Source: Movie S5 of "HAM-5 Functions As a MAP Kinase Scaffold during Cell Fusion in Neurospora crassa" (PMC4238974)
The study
The authors look for proteins that work with the MAP kinase MAK-2 when genetically identical cells of this fungus sense each other, grow towards each other and fuse. One candidate is HAM-5, a protein needed for fusion whose biochemical function was unknown.

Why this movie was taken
Most of the study uses germlings (germinated asexual spores). Here the authors turn to hyphae of a mature colony, where the signals may differ and cytoplasm flows. Two hyphae are filmed, a homing hypha and a receptive hypha; the paper notes a septum near the place where they interact. Both tagged proteins, HAM-5-GFP (green) and MAK-2-mCherry (red), are imaged by spinning-disk confocal microscopy. Panels: upper left brightfield, lower left GFP, lower right mCherry, upper right GFP and mCherry merged. The printed clock runs from 0 to 59 min 30 s, 120 frames, about 30 s apart. No scale bar is shown.

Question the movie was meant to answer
Where are HAM-5 and MAK-2 in the two hyphae over the hour, does their distribution change with time, and how do the two proteins and the two hyphae compare?

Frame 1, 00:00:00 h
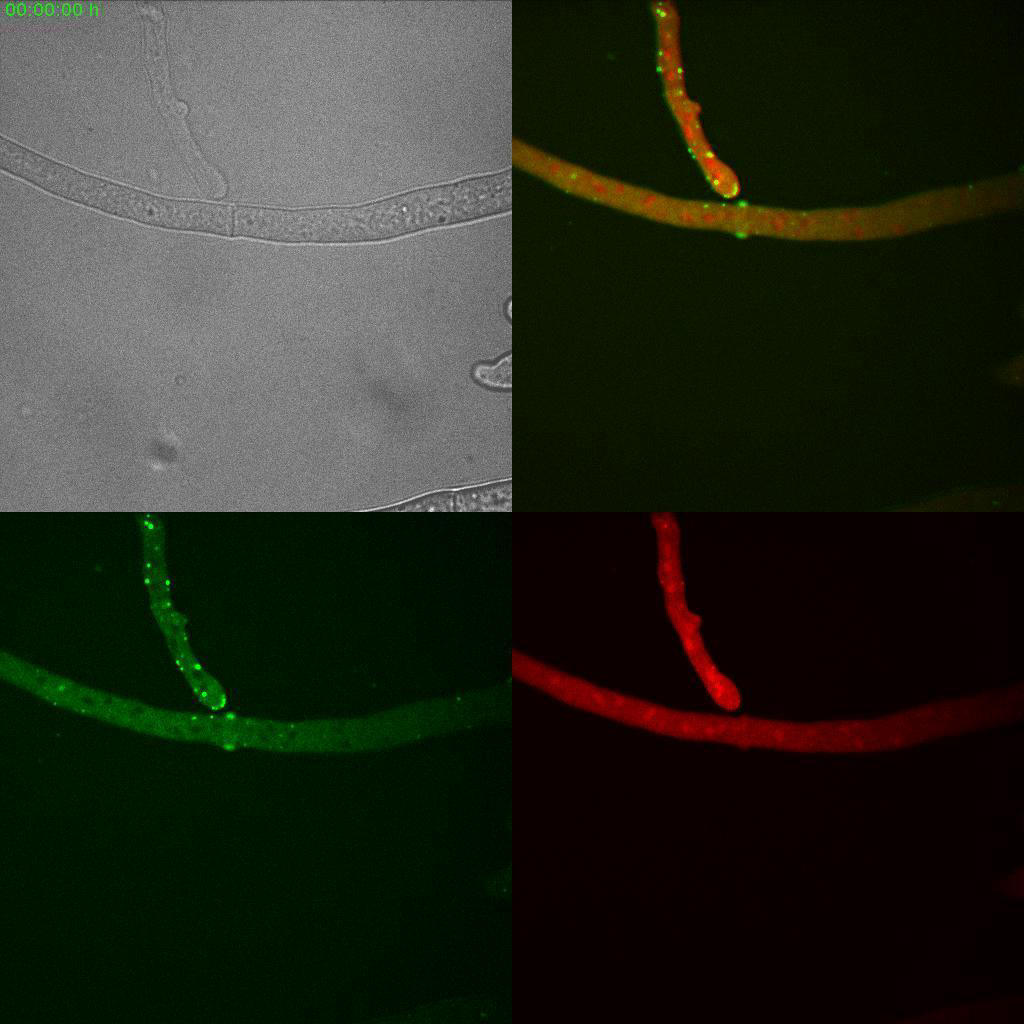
Two hyphae of one *Neurospora* colony are about to join: a slender homing hypha has grown its tip almost onto the side of a wider receptive hypha, close to a septum. Fusion of this kind links a colony into a network that shares cytoplasm and nuclei. In germlings, other work shows MAK-2 arriving at and leaving the facing tips every few minutes, in alternation with another protein, SO, as if the partners take turns signalling. The movie asks whether mature hyphae do something similar, and whether HAM-5 travels with the kinase.

The two cytoplasms still look separate, with a narrow dark gap between the fluorescent hyphae. HAM-5 forms a crescent at the homing tip and bright puncta along that hypha, many near its edge, so the tip is already polarised toward its partner. In the receptive hypha HAM-5 is mostly diffuse, with few puncta, but it gathers at both edges of the septum, one of them facing the tip. That could be a response to the partner or ordinary septal localisation. MAK-2 is largely cytosolic, with brighter round patches where HAM-5 is dim; these are probably nuclei. It shows no comparably distinct tip crescent or septal spots. One frame cannot reveal whether either pool oscillates.

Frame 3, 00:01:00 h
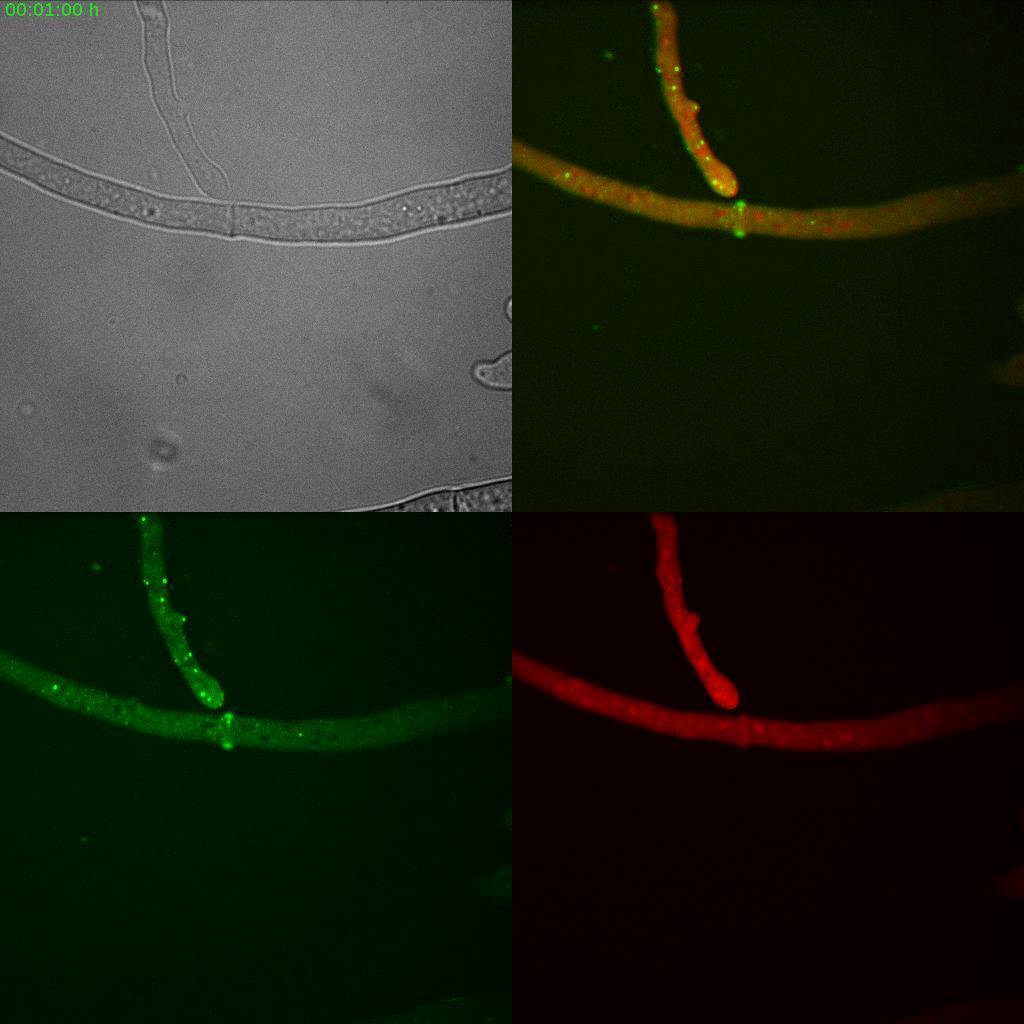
HAM-5 appears to be redistributing, in opposite directions in the two hyphae. In the homing hypha the tip crescent has faded by one minute, leaving diffuse signal and a few internal puncta, and the puncta along its edges are fewer and dimmer. Meanwhile HAM-5 at the receptive hypha's septum has brightened, and the two edge spots are now joined by signal across the septum. The tip has not advanced noticeably and the dark gap persists, so this precedes any visible cytoplasmic mixing.

This would fit partners taking turns, with HAM-5 leaving one side as it assembles on the other, but a single change does not make a cycle. The focal plane also shifted, which could dim one site and brighten the other. A return of the crescent as the septum dims would argue for real alternation.

MAK-2 stays mostly cytosolic, its probable nuclear patches less distinct in the homing hypha. A faint MAK-2 line at the septum hints that it may be joining HAM-5 there.

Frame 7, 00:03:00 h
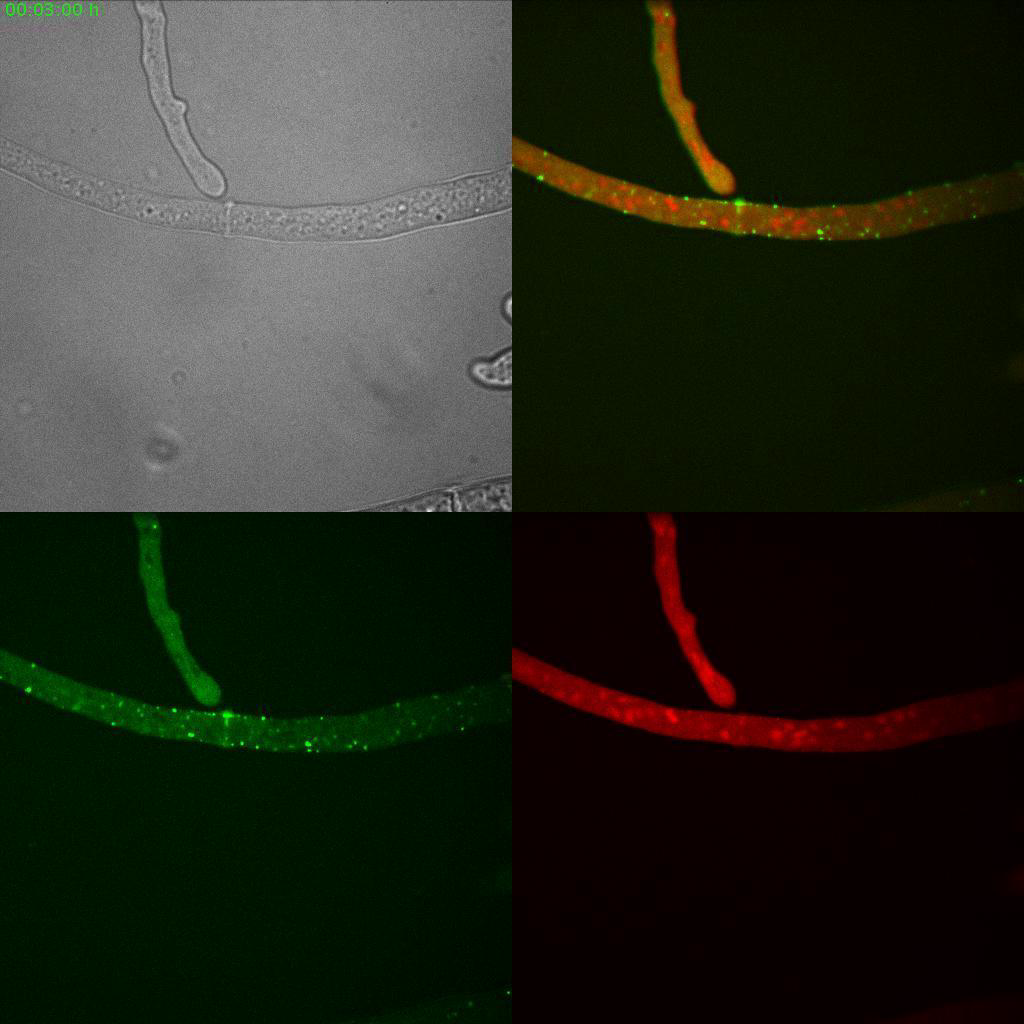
HAM-5 has changed sides: the receptive hypha now assembles it into puncta along its cortex while the homing hypha loses nearly all of its own. The change is probably real. Receptive puncta already doubled at 1:30, before the plane moved, and from 2:00 to 3:00, in one plane, they kept increasing on both sides of the septum as homing puncta fell to about six. This fits the opposite redistribution seen at one minute, with the two partners active in turn, although one swap is not yet a cycle. Puncta also appear in a neighbouring hypha, so they are not unique to the touching pair.

The homing tip keeps only diffuse HAM-5, without a returning crescent, and the gap shows no sign of fusion. HAM-5 stays strong at the septal edge facing the homing tip, which could be where the receptive hypha assembles a complex in response. The opposite edge dimmed exactly when the plane shifted, so that loss is probably optical.

MAK-2 appears as clearer round patches in the receptive hypha, probably nuclei, at least partly through focus. Its faint septal line is no longer distinct, so joint recruitment with HAM-5 remains unsupported.

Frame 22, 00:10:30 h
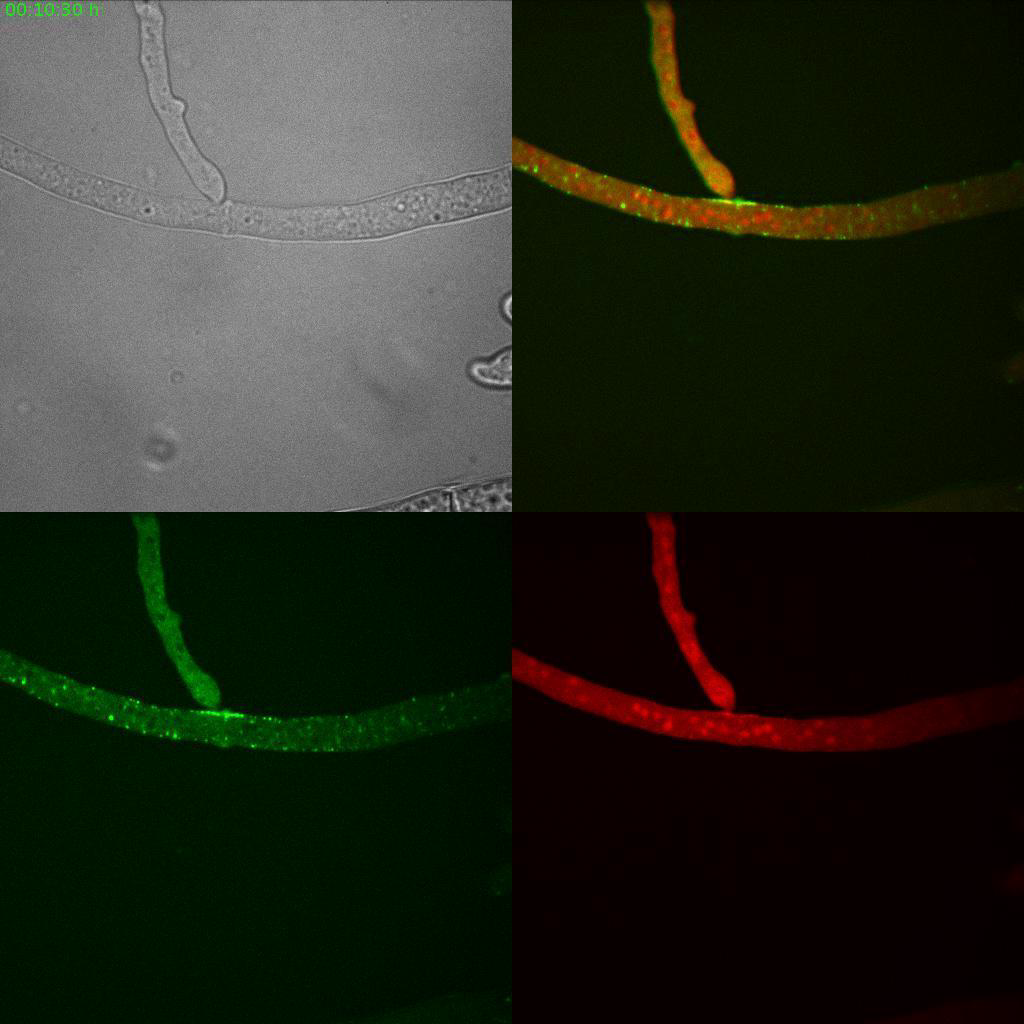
The two hyphae take turns assembling HAM-5, and the receptive side is now active. From 5:00 to 8:00 the homing hypha refilled with puncta and rebuilt a bright crescent at its tip while receptive puncta disappeared. The plane then matched that at 1:00, when the crescent was missing, so the crescent really left and returned. MAK-2 joined it as a thin bright rim at the same apex, which is the first clear sign that the kinase travels with HAM-5 and argues for a signalling complex at the membrane.

From 8:30 to 10:30, again in one plane, the swap reverses: receptive puncta multiply and HAM-5 spreads into a bright strip along the cortex beneath the arriving tip. The strip runs along the side wall rather than across the septum, so it looks like a response to the partner, perhaps preparing signalling or wall remodelling. Receptive puncta were abundant near 3:30 and are again near 10:30, suggesting a cycle of about 7 minutes, with the homing hypha half a cycle out of step. This resembles turn-taking, though slower than the 3 to 5 minutes reported for HAM-5 in germlings (PMC4239118).

The homing tip now appears to touch the receptive wall, without clear cytoplasmic continuity. MAK-2 adds only a faint line along the strip and shows sharper, probably nuclear, patches in the receptive hypha.

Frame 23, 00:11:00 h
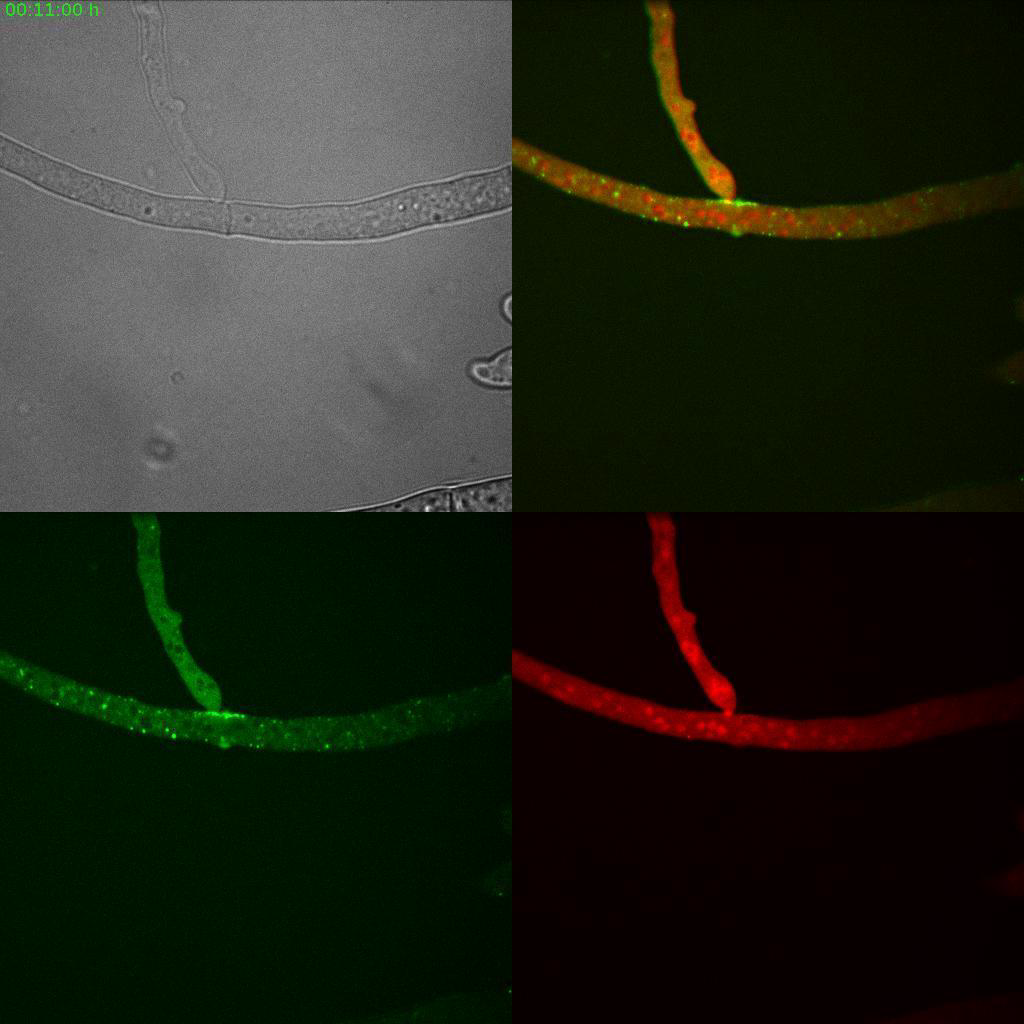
The receptive hypha keeps its HAM-5 strip beneath the homing tip, and little else in the system changed in these 30 seconds. The focal plane shifted again, bringing the receptive walls and septum into sharp view and blurring the homing hypha. The strip stays bright through that shift, which strengthens the case for a stable cortical assembly. HAM-5 also shows again at the septum's far edge, so its dimming at 3 min was probably at least partly optical. The septum therefore seems to hold some HAM-5 of its own, with much more on the partner's side.

The homing tip narrows onto the receptive wall, where a small MAK-2-bright point now meets the HAM-5 strip. This could be MAK-2 gathering at the contact, or just cytoplasm filling the narrow apex as focus changes. No clear cytoplasmic channel is visible.

In the homing hypha, dark holes in HAM-5 roughly match MAK-2-bright patches, supporting nuclei that contain MAK-2 but largely exclude HAM-5.

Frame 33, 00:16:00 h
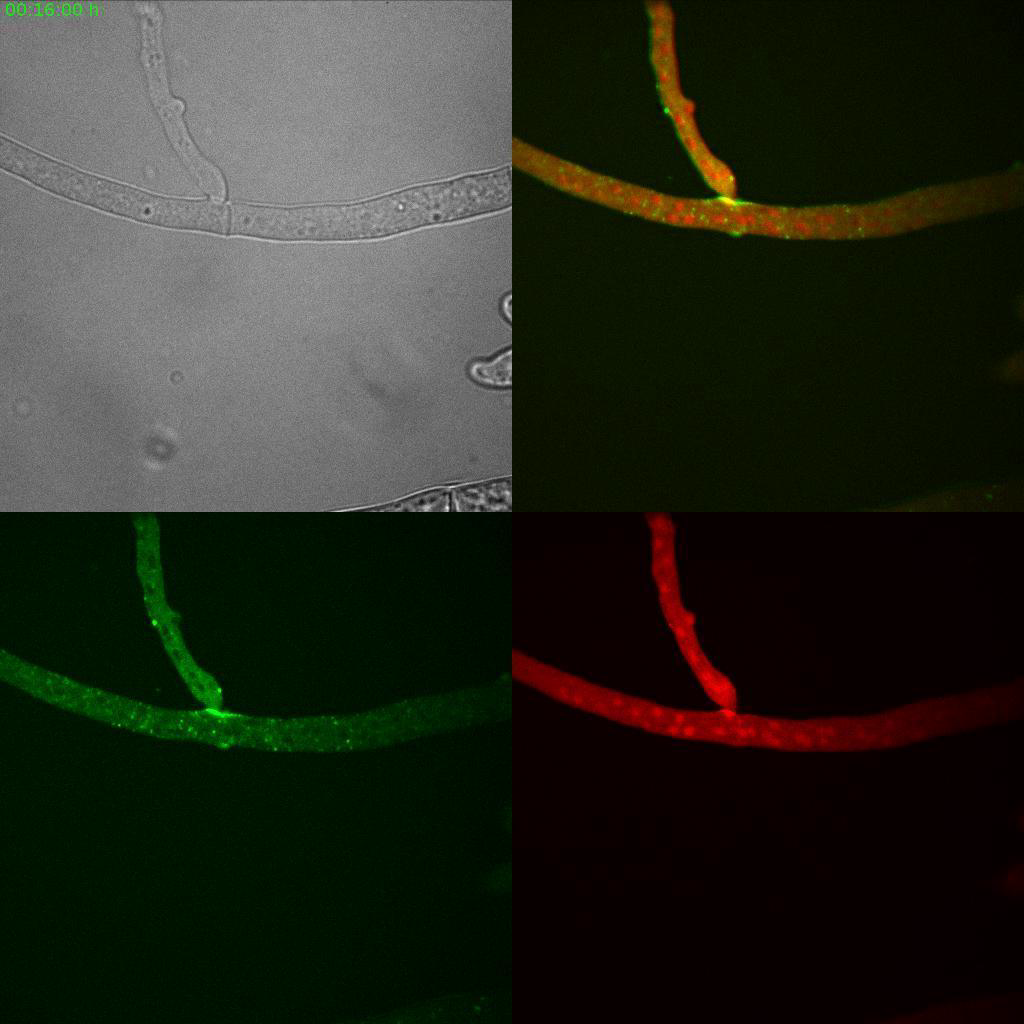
The two hyphae complete another exchange of HAM-5 while their contact stays labelled. Receptive puncta thin from 11:00, and by 13:30 to 14:00 the homing hypha is full of puncta while the receptive hypha is nearly clear. By 16:00 receptive puncta are back and homing ones are fading. Focus drifts only slightly from 13:00 to 16:00, so this is probably real alternation between the partners.

The contact assembly takes part. At 11:00 HAM-5 extends along the receptive cortex on both sides of the tip. At 13:00 to 14:00 it shrinks to a compact patch under the apex, with small puncta in the homing neck, and by 16:00 the arms spread along the receptive wall again. The patch may therefore be fed by both cells in turn, while the arms belong to the receptive side's active phase. HAM-5 may hold signalling components where the walls must be remodelled.

The homing tip has stopped advancing, as if pressed or glued to the wall, and the receptive edge seems to rise slightly toward it, possibly an early bulge. MAK-2 is now bright at the contact, overlapping HAM-5, which makes recruitment there more plausible, though cytosol could contribute. No open pore or flow between the hyphae is evident.

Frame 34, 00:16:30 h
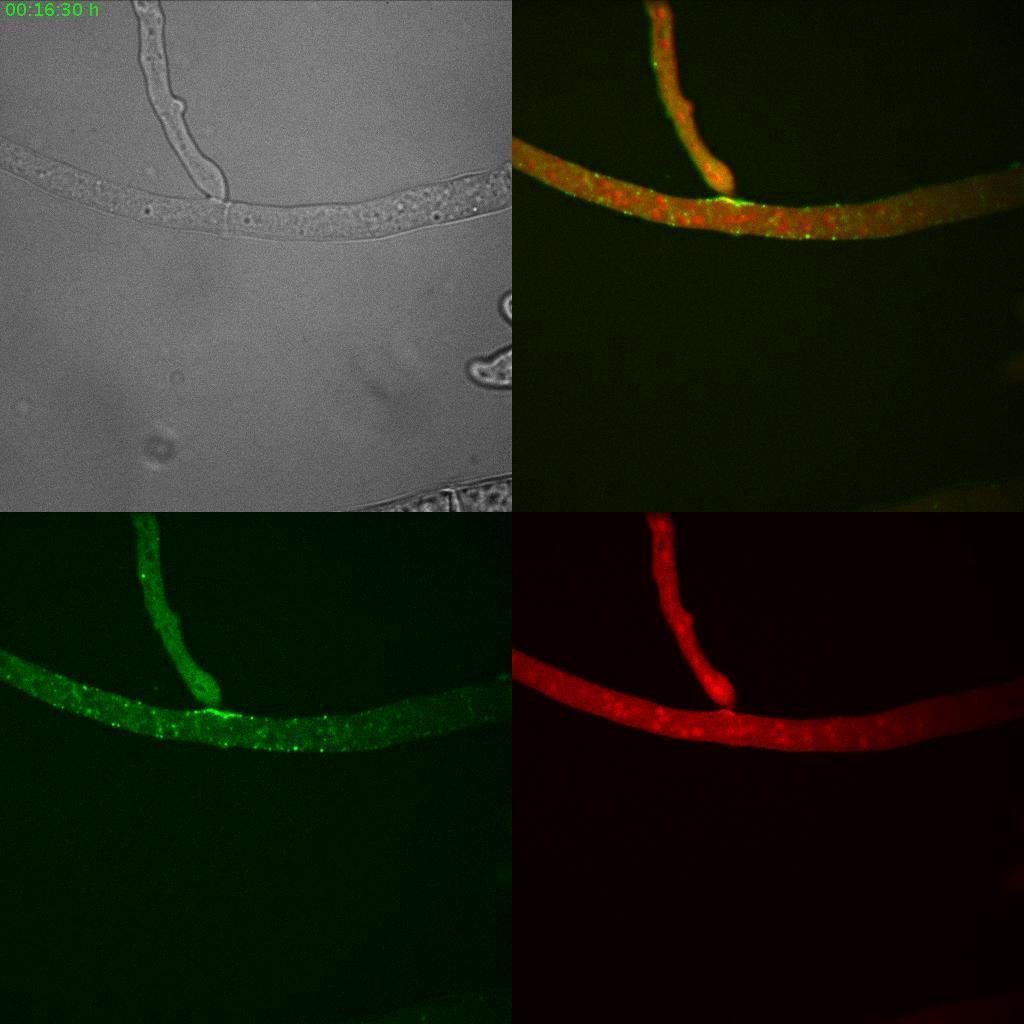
The receptive hypha is in its active phase, with HAM-5 puncta along both edges and a long HAM-5 strip beneath the homing tip, while the homing hypha has almost none. In this slightly different focal plane a thin dark gap separates the strip from the homing tip's fluorescence, so most of the visible assembly now lies on the receptive side. The homing apex shows only diffuse HAM-5 around a dark, probably nuclear or vacuolar, hole. Its small bright spots from 16:00 are gone; focus exaggerates this step, but homing puncta had been falling since 14:00.

The receptive edge still rises slightly toward the tip, with a faint MAK-2 rim along the rise. This keeps the possible bulge and weak MAK-2 recruitment plausible, though a cytosol-filled bulge could look similar.

The puncta at the receptive edges are as expected if many sit at the cortex. The gap gives no sign of an open pore.

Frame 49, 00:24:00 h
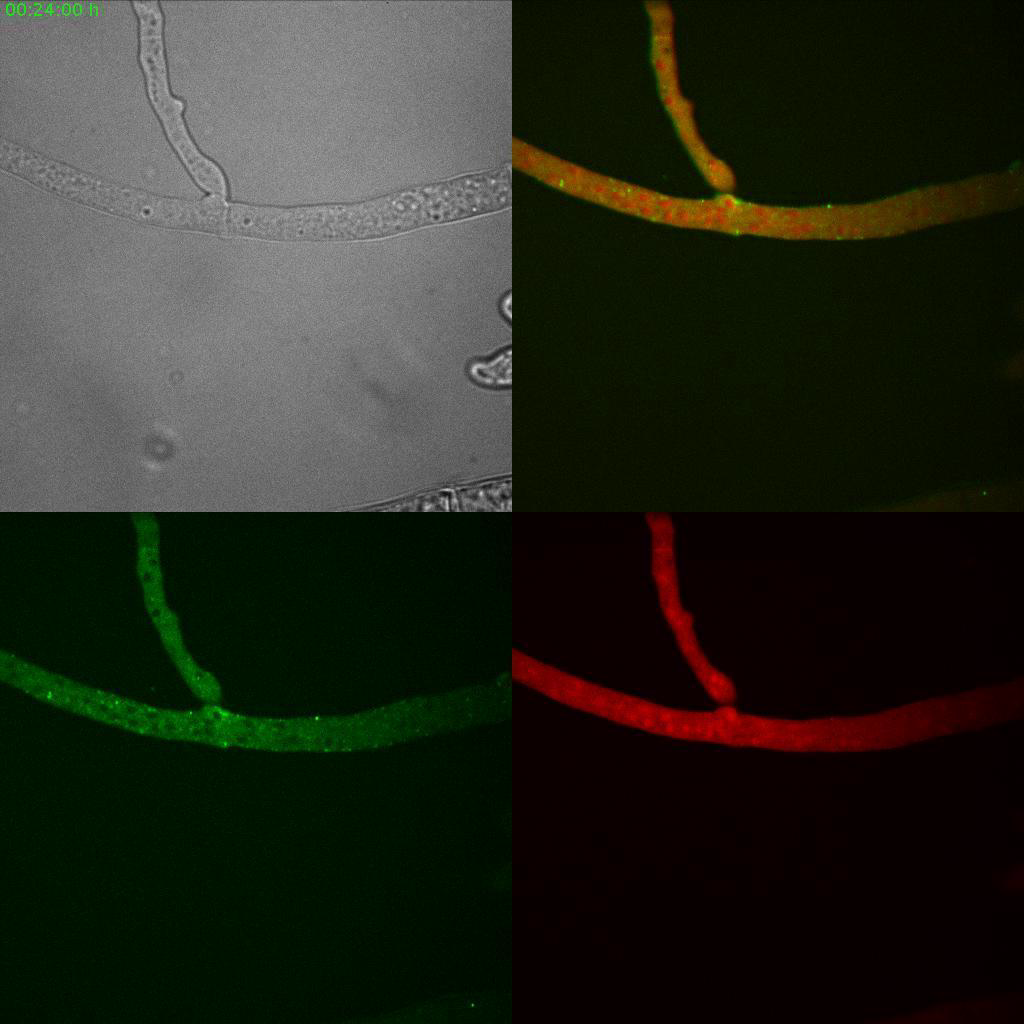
The receptive hypha is now pushing a small peg out toward the homing tip, beside the septum. The slight rise seen at 16:30 has become a rounded bump filled with MAK-2 and diffuse HAM-5, and the boundary between the cells has moved a little toward the homing side. The last of the gap is therefore being closed mainly from the receptive side. In other *Neurospora* work, receptive hyphae often answer a partner with such pegs, which need local wall softening and secretion.

The partners also swap HAM-5 once more. Homing puncta peak around 19 to 21:30 while the receptive hypha is nearly clear, and receptive puncta return by 22 to 23 as the homing ones decline. Focus is steady from 18:30 to 22:00, so this third alternation is well supported, with about 6 to 7 minutes between receptive peaks. The contact patch is compact during the homing phase and spreads along the receptive cortex afterwards.

By 24:00 HAM-5 at the contact has weakened to short patches around the bump. It declines from 22:30 to 24:00 in one plane, so some protein has probably left rather than only spread over the peg. MAK-2 is bright in the bump, but cytosol filling it may explain much of this. A thin dark line still separates the two cytoplasms, giving no evidence of fusion.

